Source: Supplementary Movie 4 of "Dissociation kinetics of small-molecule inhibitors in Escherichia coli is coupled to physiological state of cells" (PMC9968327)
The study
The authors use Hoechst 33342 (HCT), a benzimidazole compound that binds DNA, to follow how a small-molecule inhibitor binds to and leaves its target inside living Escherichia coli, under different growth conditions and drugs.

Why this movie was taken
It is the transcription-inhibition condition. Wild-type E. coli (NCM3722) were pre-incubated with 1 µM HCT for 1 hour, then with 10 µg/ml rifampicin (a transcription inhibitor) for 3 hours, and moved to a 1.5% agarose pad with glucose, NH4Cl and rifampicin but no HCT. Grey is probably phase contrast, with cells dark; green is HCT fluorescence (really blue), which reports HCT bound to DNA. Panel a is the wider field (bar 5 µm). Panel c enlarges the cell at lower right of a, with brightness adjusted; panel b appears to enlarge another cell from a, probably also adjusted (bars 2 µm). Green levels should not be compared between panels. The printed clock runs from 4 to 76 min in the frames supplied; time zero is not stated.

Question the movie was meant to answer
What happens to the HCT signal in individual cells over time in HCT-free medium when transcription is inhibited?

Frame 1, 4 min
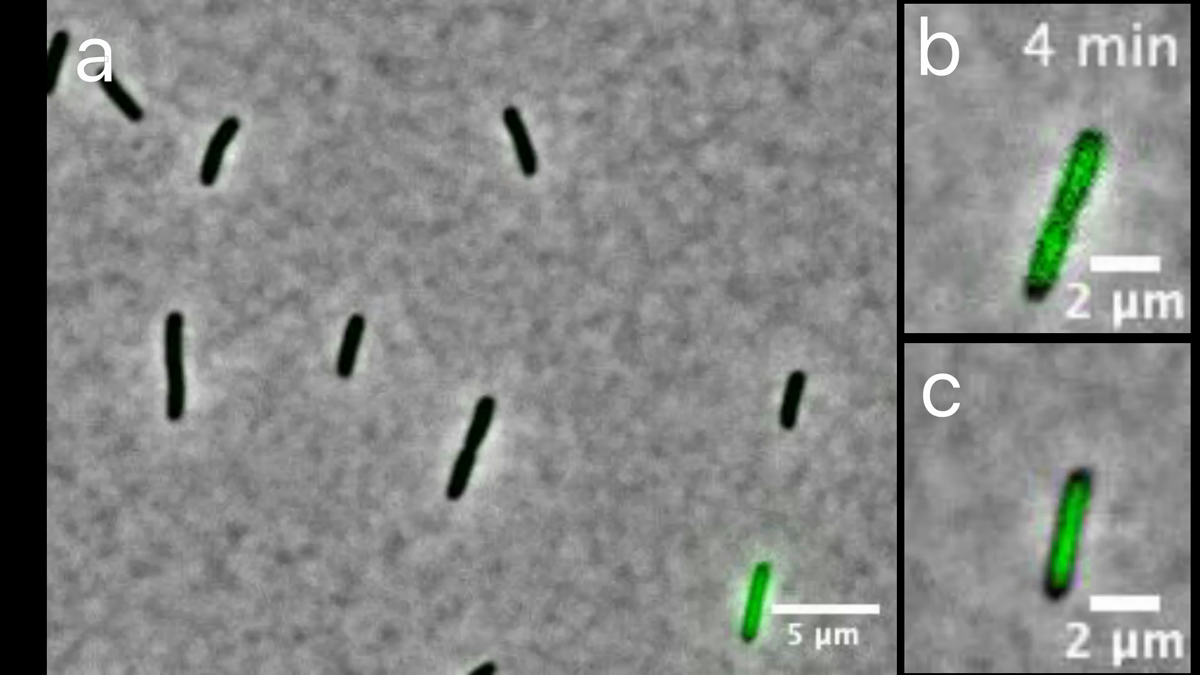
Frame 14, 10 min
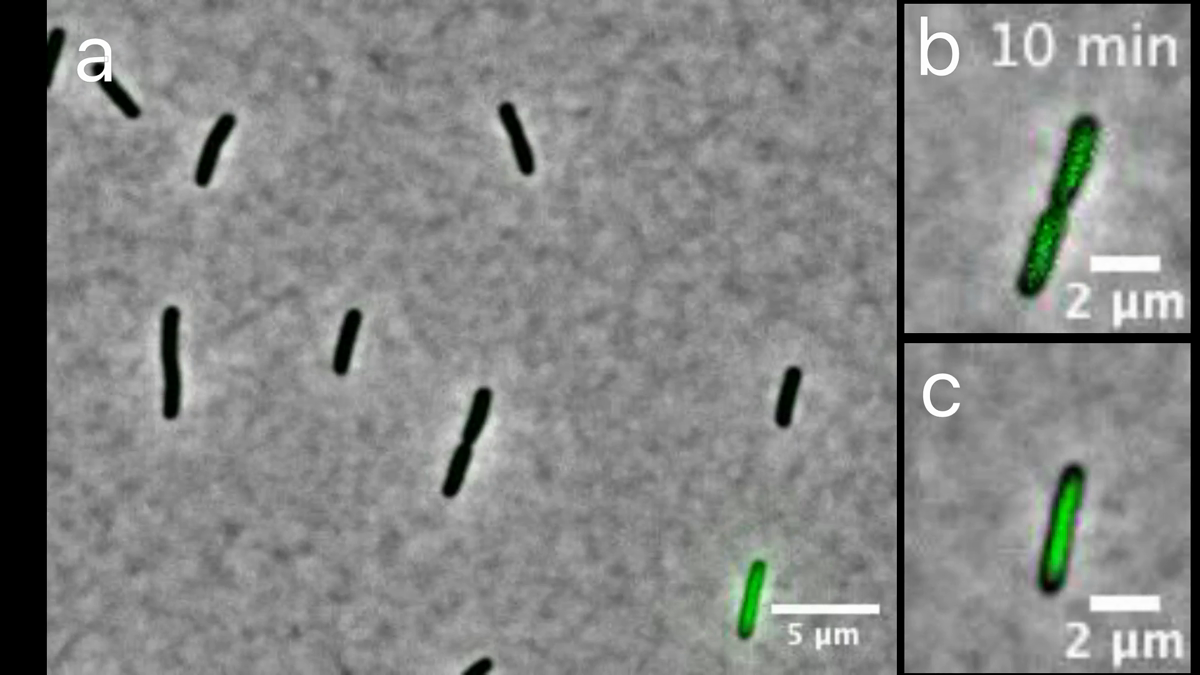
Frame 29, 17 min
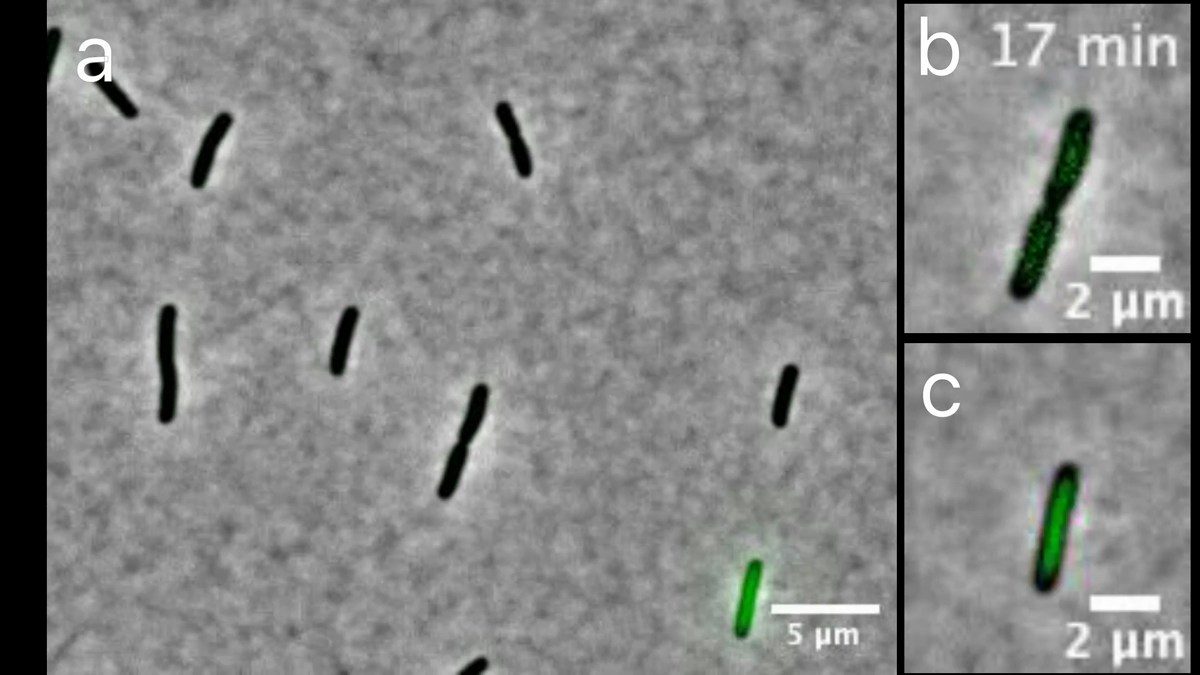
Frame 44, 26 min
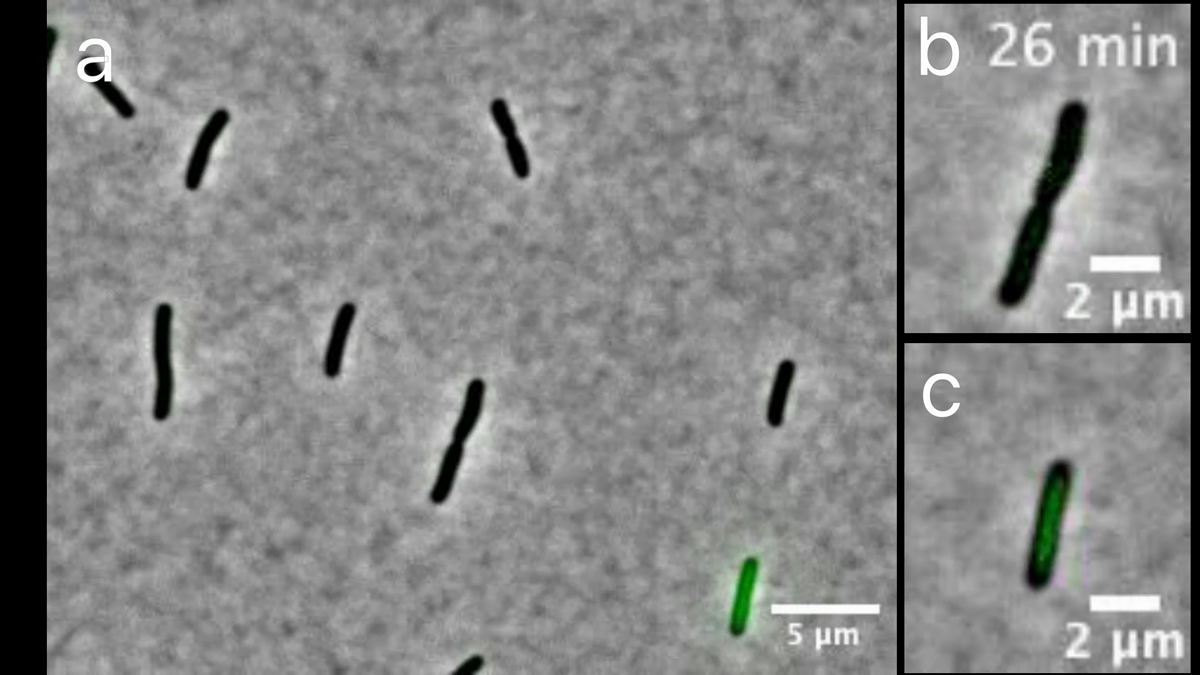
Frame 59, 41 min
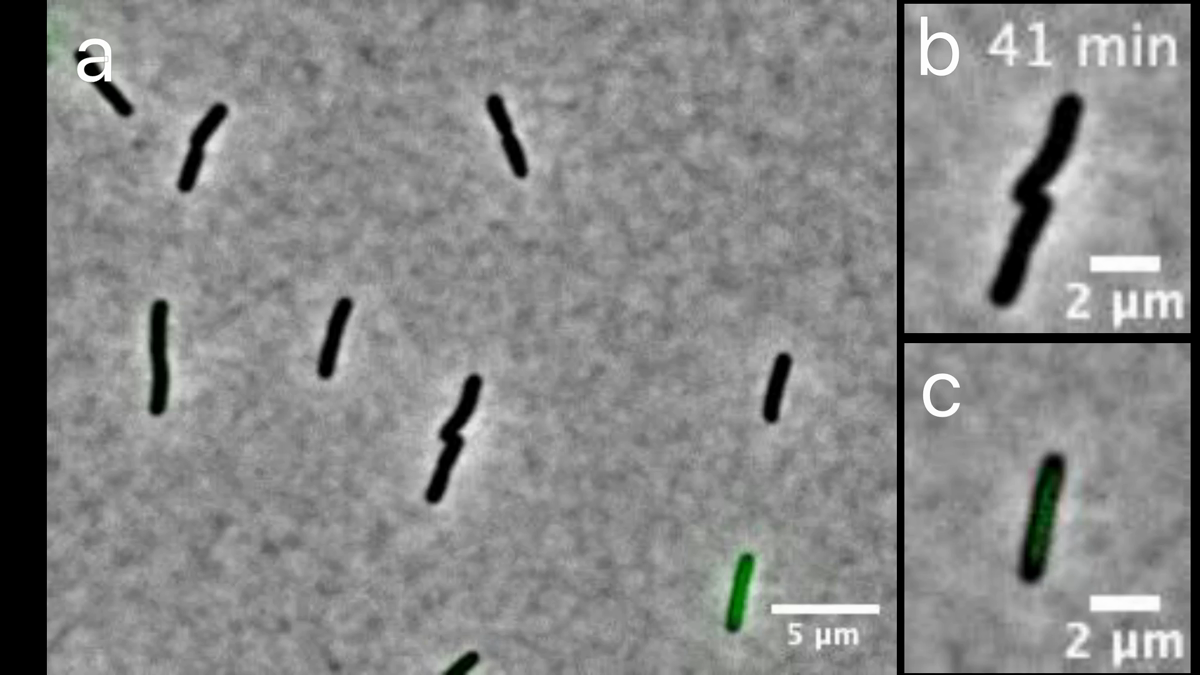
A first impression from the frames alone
Extensive elongation and division after three hours in rifampicin. Seen: almost every cell lengthens at first, the b cell divides, an upper cell splits, and the medium-length cell gains roughly 60%. Established: rifampicin blocks transcription initiation and normally curtails growth. Inference: the dose may be incompletely inhibitory, the drug may have decayed or been poorly available, or cells may be resistant. Near-universal initial growth argues against rare resistant mutants. This limits how firmly HCT loss can be attributed to cells lacking transcription.

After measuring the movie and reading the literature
Bacteria keep growing on a transcription-blocking drug
In a film meant to show bacteria with gene reading switched off, six of seven measured cells were still lengthening after three hours in the drug and two divided, although only two kept growing to the end; how far gene reading was really blocked was not measured.

What was not tested comes first: nobody measured RNA synthesis or drug level in these cells, and no second rifampicin movie exists. The growth is seen; its cause is inferred.

Seven cells stay wholly in view. Outlined in the red channel, which the green dye does not enter, six of seven lengthen from the first frame at 0.41-0.47 per hour (0.34-0.39 by area), and the very bright cell of panel c does not. The medium cell reaches 1.60 times its length and the b cell 1.49 times its area. Two of seven separate into daughters at about 41-46 min. Outline threshold hardly matters, and the flat bright cell argues against drift or focus.

The first reader's 60% is right, but persistence is the minority. Only two of seven cells grow to the end, and both slow in the last 15 min. The left, right and upper-left cells stop at about 20, 46 and 61 min and shrink; the upper-mid cell almost stops. In chloramphenicol, ten of ten cells lengthen just 2.5-7%, though that drug blocks translation and is not a matched control.

The drug-free bulk rate is about 1 per hour, but one antibiotic-free microcolony on a pad grew at only 0.64, so 'slowed' is safe and 'how much' is not. I favour an incomplete block. The paper's own culture at 10 µg/ml tracks the untreated one for roughly two hours, and 5 µg/ml is called marginal. PMC13595921 gives an MIC of 7.5 µg/ml in LB and says halting RNA production needs 50-500 µg/ml; PMC7818497 used 300 µg/ml with cephalexin to stop residual division. Similar initial growth in six of six growers argues against rare mutants.

Against this, the bulk culture was flat by about three hours, so something eased inhibition at plating, or exposure was shorter: Methods say rifampicin went in with HCT for 45 min, the legend says 3 h. Running down of stored protein also fits the cells that stop.

The paper partly covers this: it states that growth stops slowly and plots slow-growth and no-growth bars separately, but the parts read do not describe growth in this film. The caution is fair and limited: these are slowed cells, not shown to lack transcription, and the paper's correlation does not need a total block. Unbinding rates cannot be taken from the adjusted insets. One lead remains: three of three arrested cells regain green after stopping, while neither sustained grower does. Nascent-RNA labelling on the same pads would decide.

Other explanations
Main alternatives (shares with the leading 68%, about 5% other):
1. Complete block, growth on stored protein/mRNA: about 11%. For: 4 of 6 growers stop or nearly stop, and the other 2 slow late. Against: 2 of 6 grow through 72 min, over 4 h after the drug. Chloramphenicol cells grow little (10 of 10), but that drug blocks translation, so it is not a direct test.
2. Drug exposure shorter than the legend says: about 13%. Methods: rifampicin added with HCT, 45 min before washing; legend: 3 h. Such a film would fall in the slow-down window.
3. rpoB mutants or resistant culture: about 2%. Against: 6 of 6 growers start alike; later arrest in 3.
4. Segmentation, drift or focus artefact: about 1%.
Possible contributors, not alternatives, all untested: lower active drug on the pad (binding, heat, decay); relief from HCT washout (HCT and rifampicin act together; but 1 µM HCT alone does not slow growth); UV/HCT phototoxicity for the later arrests.

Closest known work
Nearest: PMC13595921 (opened, passages): E. coli MG1655, MIC 7.5 µg/ml in LB, no growth effect at 2.5 µg/ml, full RNA halt said to need 50-500 µg/ml. Same: growth continues under partial rifampicin. Different: strain, medium, lower dose, no pad time-lapse.
PMC9968327 (source, opened): same dose, delayed bulk arrest, slow-growth class; no single-cell growth record after 3 h.
PMC7818497 (opened, passages): 300 µg/ml rifampicin with cephalexin because residual division occurs; same residual division, much higher dose.
PMC10782999 (opened, passages): outer membrane lowers rifampicin susceptibility in Gram-negatives; killing mild.
Search listing only, not opened: PMC10586251 (rifampicin growth/killing model), PMC6007937 and PMC5516257 (Hoechst accumulation and efflux).
Left as new: only the single-cell timing here, a common initial rate in 6 cells that then splits into 2 sustained and 4 stopping or nearly stopping.

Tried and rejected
HCT fading as k_off: rejected. Naive first-10-min slopes are 0.04-0.12/min (b inset 0.076; Movie 5 0.083 against a published value of about 0.07), seemingly faster than Fig. 2b's rifampicin bars. But for the same bright cell inset c = 1.49 x panel a - 93 (r = 0.99), so that inset has a subtracted black level, and the fit gives 0.037/min in c against about 0.013/min in a: it fails its known-answer test. The legend confirms adjusted brightness in b and c. Movie 5's free fit is 0.087, also above the published value. Panel a growers span only about 6-9 grey levels. No contradiction with Fig. 2b is claimed.
Daughter growth: watershed split failed at most times; b-cell growth is therefore given as total area, since its length stops rising when daughters slide past each other.
Tests the claim needs but that cannot be run: nascent RNA on the pads, rifampicin level, rpoB sequencing, rifampicin without HCT, and a no-light control. Movies 2 and 3 not opened (other drugs, no rifampicin).

